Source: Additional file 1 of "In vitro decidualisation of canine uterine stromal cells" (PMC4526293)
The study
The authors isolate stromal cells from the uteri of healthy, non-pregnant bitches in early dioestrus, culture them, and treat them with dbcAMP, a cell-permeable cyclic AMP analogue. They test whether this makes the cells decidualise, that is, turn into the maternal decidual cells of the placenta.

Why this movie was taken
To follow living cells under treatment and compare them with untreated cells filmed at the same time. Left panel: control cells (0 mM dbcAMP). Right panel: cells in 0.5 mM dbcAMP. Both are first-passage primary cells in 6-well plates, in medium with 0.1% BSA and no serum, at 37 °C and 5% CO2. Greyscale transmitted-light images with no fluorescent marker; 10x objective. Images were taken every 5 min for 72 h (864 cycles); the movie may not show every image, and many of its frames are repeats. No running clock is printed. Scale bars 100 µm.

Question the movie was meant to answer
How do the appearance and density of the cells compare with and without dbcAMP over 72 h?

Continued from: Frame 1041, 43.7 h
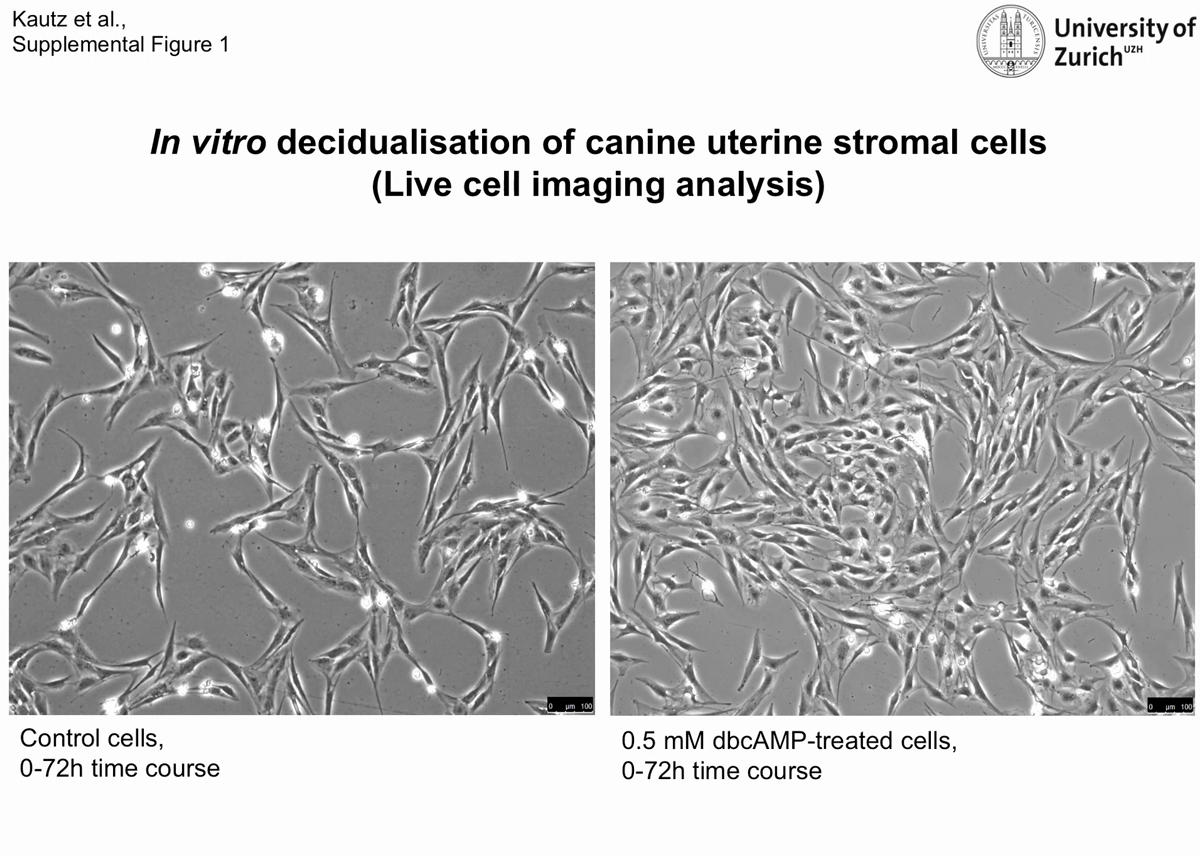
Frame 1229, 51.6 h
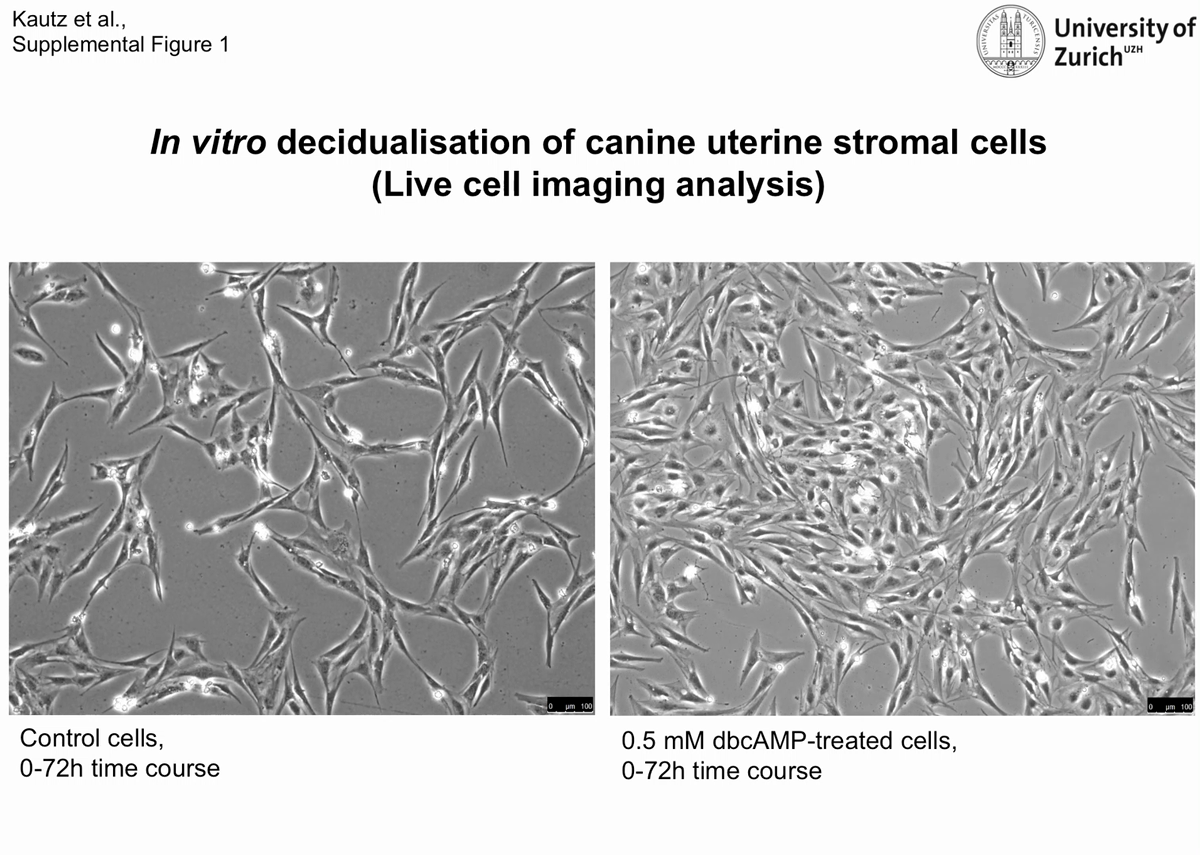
The dbcAMP-treated population now contains more cells that are broad as well as compact. Inside the ring, a cell at the inner right already has wide, pale, fan-edged cytoplasm around a clear nucleus by about 46 h, and by 47.7 h many others look similar; rounded, flat cells also lie among spindles at the right and upper left, where packing is looser. This weakens crowding as the only explanation and fits sustained PKA-driven remodelling toward a decidual-like shape. Spindles still dominate, however, and gene expression remains unseen.

Retraction also returns locally. By 49.7 to 51.6 h, bright, often spiky bodies appear along the ring's left rim and in its centre, where irregular outlines make renewed contraction or stress as likely as mitosis. True division also continues: near the persistent lower-left mound, a long spindle draws up into a large sphere at 48.8 h, two small dark bodies replace it by 49.3 h, and these lengthen by 49.7 h. Some treated cells therefore still complete cytokinesis two days into treatment.

Control cells remain slender with wide gaps. Below the centre, a bright pair gives way to elongated cells by 46.4 h, probably daughters respreading.

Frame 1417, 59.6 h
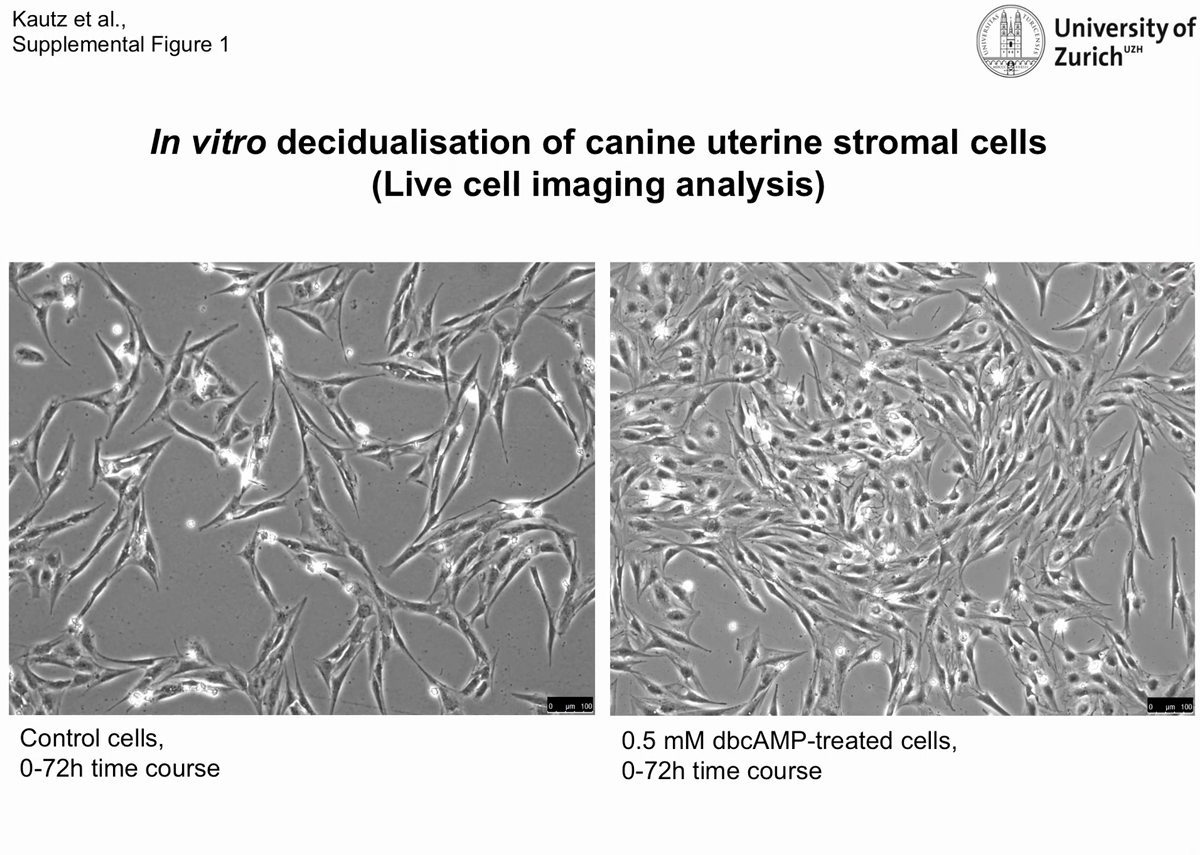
The dbcAMP-treated population now holds two states at once. Broad cells with clear nuclei become more common at the upper left and within the ring. The wide, fan-edged cell at the inner right persists through the interval: it draws in slightly around 52 to 53 h, flattens again by about 55 h and is still broad at 59.6 h. This fits continued PKA-driven remodelling toward a decidual-like shape, though spindles still stream around the centre and gene expression remains unseen. The ring's right-hand gap narrows by 59.6 h, probably through spreading and migration.

Bright, spiky bodies along the ring's left rim and farther left last the whole interval, and another at the top persists from about 55.6 h. That is too long for ordinary mitosis, so renewed retraction or stress is now likelier. The lower-left mound pulls in its long branches between about 58.7 and 59.3 h and becomes a smooth sphere, probably loosening its hold on the substrate. A smaller sphere nearby changes place from image to image, so it is a drifting, detached cell and not a daughter.

Control cells reorient but stay slender, with wide gaps and no obvious rise in density.

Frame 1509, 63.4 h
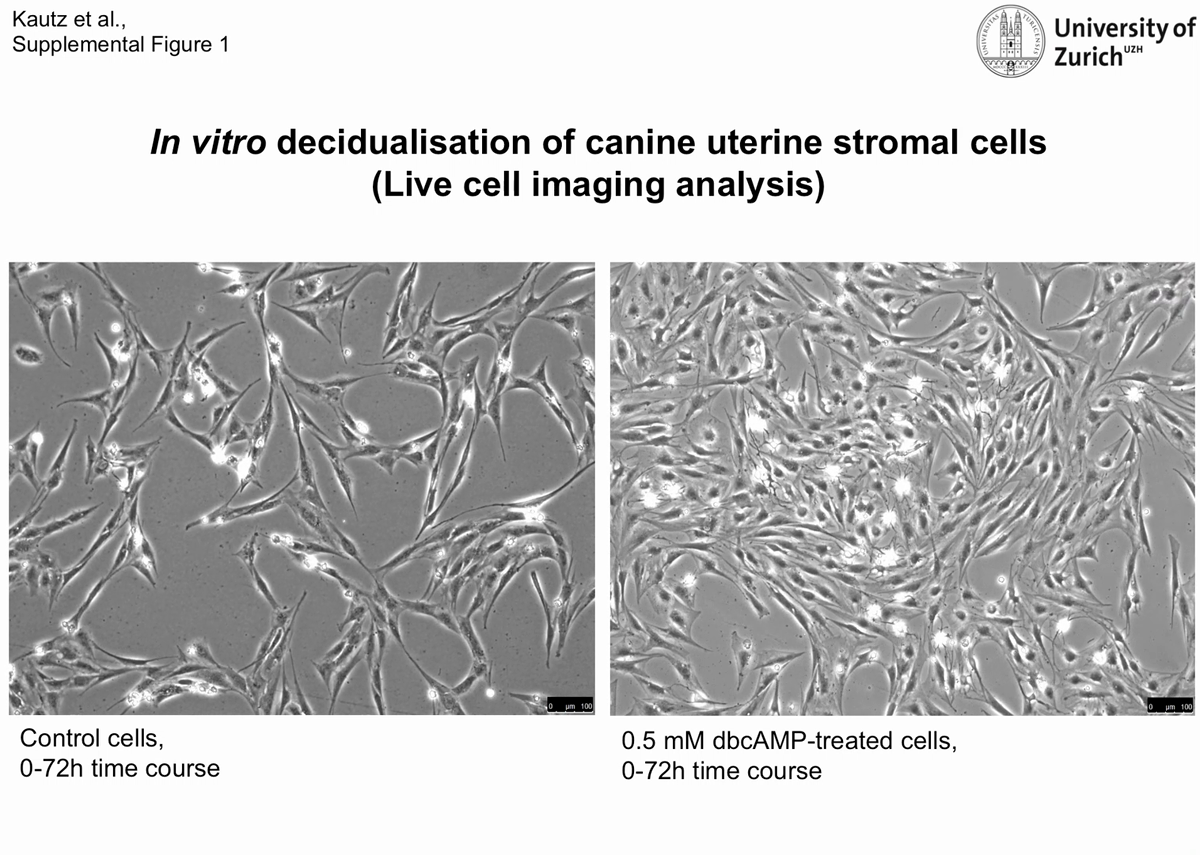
Retraction spreads again through the dbcAMP-treated population and now takes in cells that had become broad. At the inner right of the ring, a wide, flat cell with a clear nucleus draws inward from about 60.3 h and is a bright, spiky mound by 62.8 h. A neighbour just below it rounds by about 60.2 h and stays that way to 63.4 h, too long for ordinary mitosis. The broad, decidual-like shape is therefore not yet a stable end state here. Because no fresh dose is described, the cause is unclear: renewed cAMP sensitivity, crowding stress and ageing serum-free medium are all possible. Most cells nevertheless stay flat, with broad forms among spindles.

The lower-left mound puts out short spikes again from about 60.2 h, close to where it had become smooth. Its adhesion was therefore loosened rather than lost, and it re-anchors without spreading. The drifting sphere near it leaves the area before 60 h.

Control cells shift and a few round up, but they remain slender with wide gaps.

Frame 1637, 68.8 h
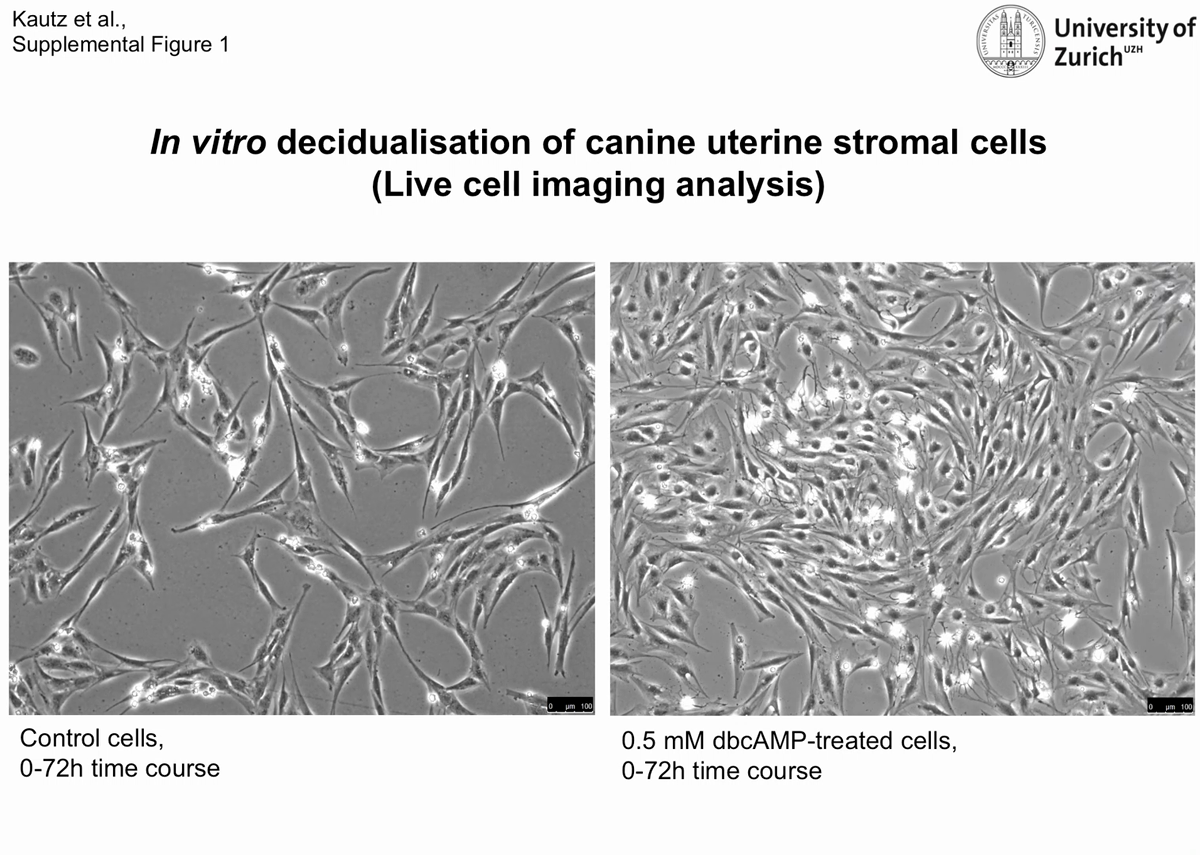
Retraction keeps moving through the dbcAMP-treated population. A row of cells along the ring's upper rim, flat at 63.4 h, draws up into bright, spiky mounds by about 66.1 h and stays that way to 68.8 h. Bright cells also accumulate along the inner right side, and one mound forms among the aligned spindles farther right. Meanwhile, bright groups at the lower rim and beyond the upper right dim as flat cells reappear there, so total adhesion loss is unlikely. Cells probably cycle asynchronously between weak and restored contractility, although ageing medium or crowding stress could contribute. Thin processes around many mounds suggest that they remain anchored.

Between the mounds, broad cells with clear nuclei persist beside dense spindles, so the decidual-like change remains partial; gene expression is still unseen.

Control cells stay slender, with the same wide gaps. Some round up briefly, but there is no obvious rise in density. The lasting spiky retraction therefore remains much more characteristic of the treated cells.

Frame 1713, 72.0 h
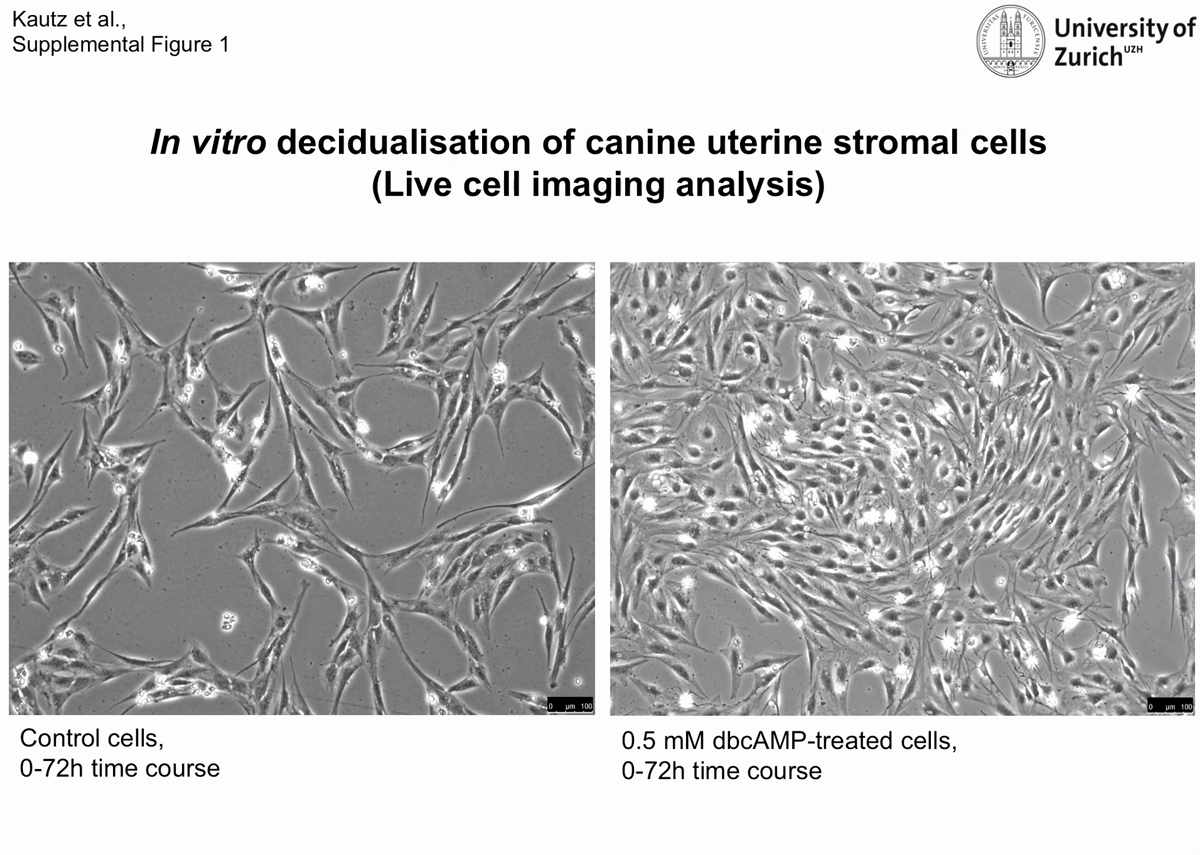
Retraction in the dbcAMP-treated population partly reverses at the end. Along the ring's inner right side, bright mounds sink from about 69.4 h and flat cells with clear nuclei take their place by 72.0 h. This again fits regained contractility on retained adhesions, while mounds at the lower rim and part of the upper rim stay drawn up. The mound among the right-hand spindles becomes lobed from about 69.4 h and shrinks to small bright remnants by 71.5 h, so it is either spreading or breaking up. Just beside it, a flat cell rounds into a sphere at 71.4 h and slender bodies open out from it by 71.8 to 72.0 h, probably a division at the very end of treatment. A blebbed-looking cluster at the far left may include dying cells.

A clump of rounded bodies settles in a bare control area by 71.5 h, probably detached cells from elsewhere. Attached control cells remain slender and widely spaced.

After three days, cells cover about nine-tenths of the treated field and three-fifths of the control, and the treated cells mix broad, decidual-like forms, spindles and spiky mounds. This supports partial morphological decidualisation, but covered area is not cell number and a single field prevents a claim of faster growth; decidual gene expression remains untested here.

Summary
Canine uterine stromal cells balance RhoA-driven contractility against adhesion; in other cells, raised cAMP weakens RhoA signalling through protein kinase A and rounds the body over branched processes within an hour (PMC3510439). Here dbcAMP-treated cells collapsed into bright mounds on thin, anchored processes. The collapse falls across a probable break in the recording near 0.3 h, so its speed is unknown. Retraction was most extensive at about 1 h and faded slowly: cells respread asynchronously from about 2.7 h, often reusing their processes, although some stayed retracted for more than a day. Treated cells kept dividing, with apparent cytokinesis at 5.3, 11.1, 15, 18.5, 21.5 and 49 h and probably at 71.8 h. The two fields covered similar areas at 14 to 18 h, then the treated cells went on spreading into the gaps. Plump polygonal cells gathered in the central ring by 43.7 h and broad cells with clear nuclei became common from about 46 to 48 h, probably partial decidual-like remodelling. A milder retraction returned from about 50 h and partly reversed by 72.0 h. Control cells, initially compact too, elongated, divided often in the first day and only rarely after about 32 h, and stayed slender with wide gaps. Recording was probably interrupted again near 43 h, so the stated hours are nominal.

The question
The movie answers partly. Appearance differs clearly: at 7.1 h many treated cells are retracted while controls are flat and elongated; at 43.7 and 72.0 h treated cells include compact and broad, decidual-like forms among many spindles, whereas controls remain slender. A dog uterine stromal line given the same dose for 72 h also becomes rounder and larger (PMC8996927). Density diverges late: covered area rises from about 41% to 92% in the treated field, and from about 35% to 57% by 18 h and only 61% by 72 h in the control. Because cover was equal near 18 h, the denser start alone does not explain the gap. Covered area mixes cell number with cell size and spreading, however, and one field per condition cannot separate proliferation from survival, migration or spreading. Shape supports partial morphological decidualisation; it cannot show decidual gene expression.

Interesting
1. Retraction returned late without a described fresh dose, and late mounds often bear many short spikes rather than a few long branches. Retraction was at its lowest just after the break near 43 h and rose only hours later, unlike the early collapse, which argues against redosing at that break. The cells may contract differently, or be stressed. The recurrence is clear; its cause is not. A live cAMP or RhoA reporter, a viability dye and medium renewal would help.

2. Brief control rounding fell from about 20 events per 8 h early on to one or two after 32 h, and cover then barely rose, while treated cells went on crowding and dividing. dbcAMP may sustain cycling, survival or spreading when serum is absent. Confidence is moderate for the control decline and low for the comparison, because mounds and crowding hide treated mitoses. Matched seeding, nuclear tracking, EdU and caspase reporters would separate these; sodium butyrate and another cAMP analogue would test whether butyrate released from dbcAMP contributes.

3. Broad, compact and spindle-shaped cells coexist, with compact cells concentrated in the central ring, and one broad cell retracted into a mound after some 15 h, so the shape is reversible. Local density or pre-existing subtypes could set responsiveness. The pattern is clear in this field; its cause is uncertain. Micropatterned densities, lineage tracking and staining for PRLR, PGR and desmin could test it.

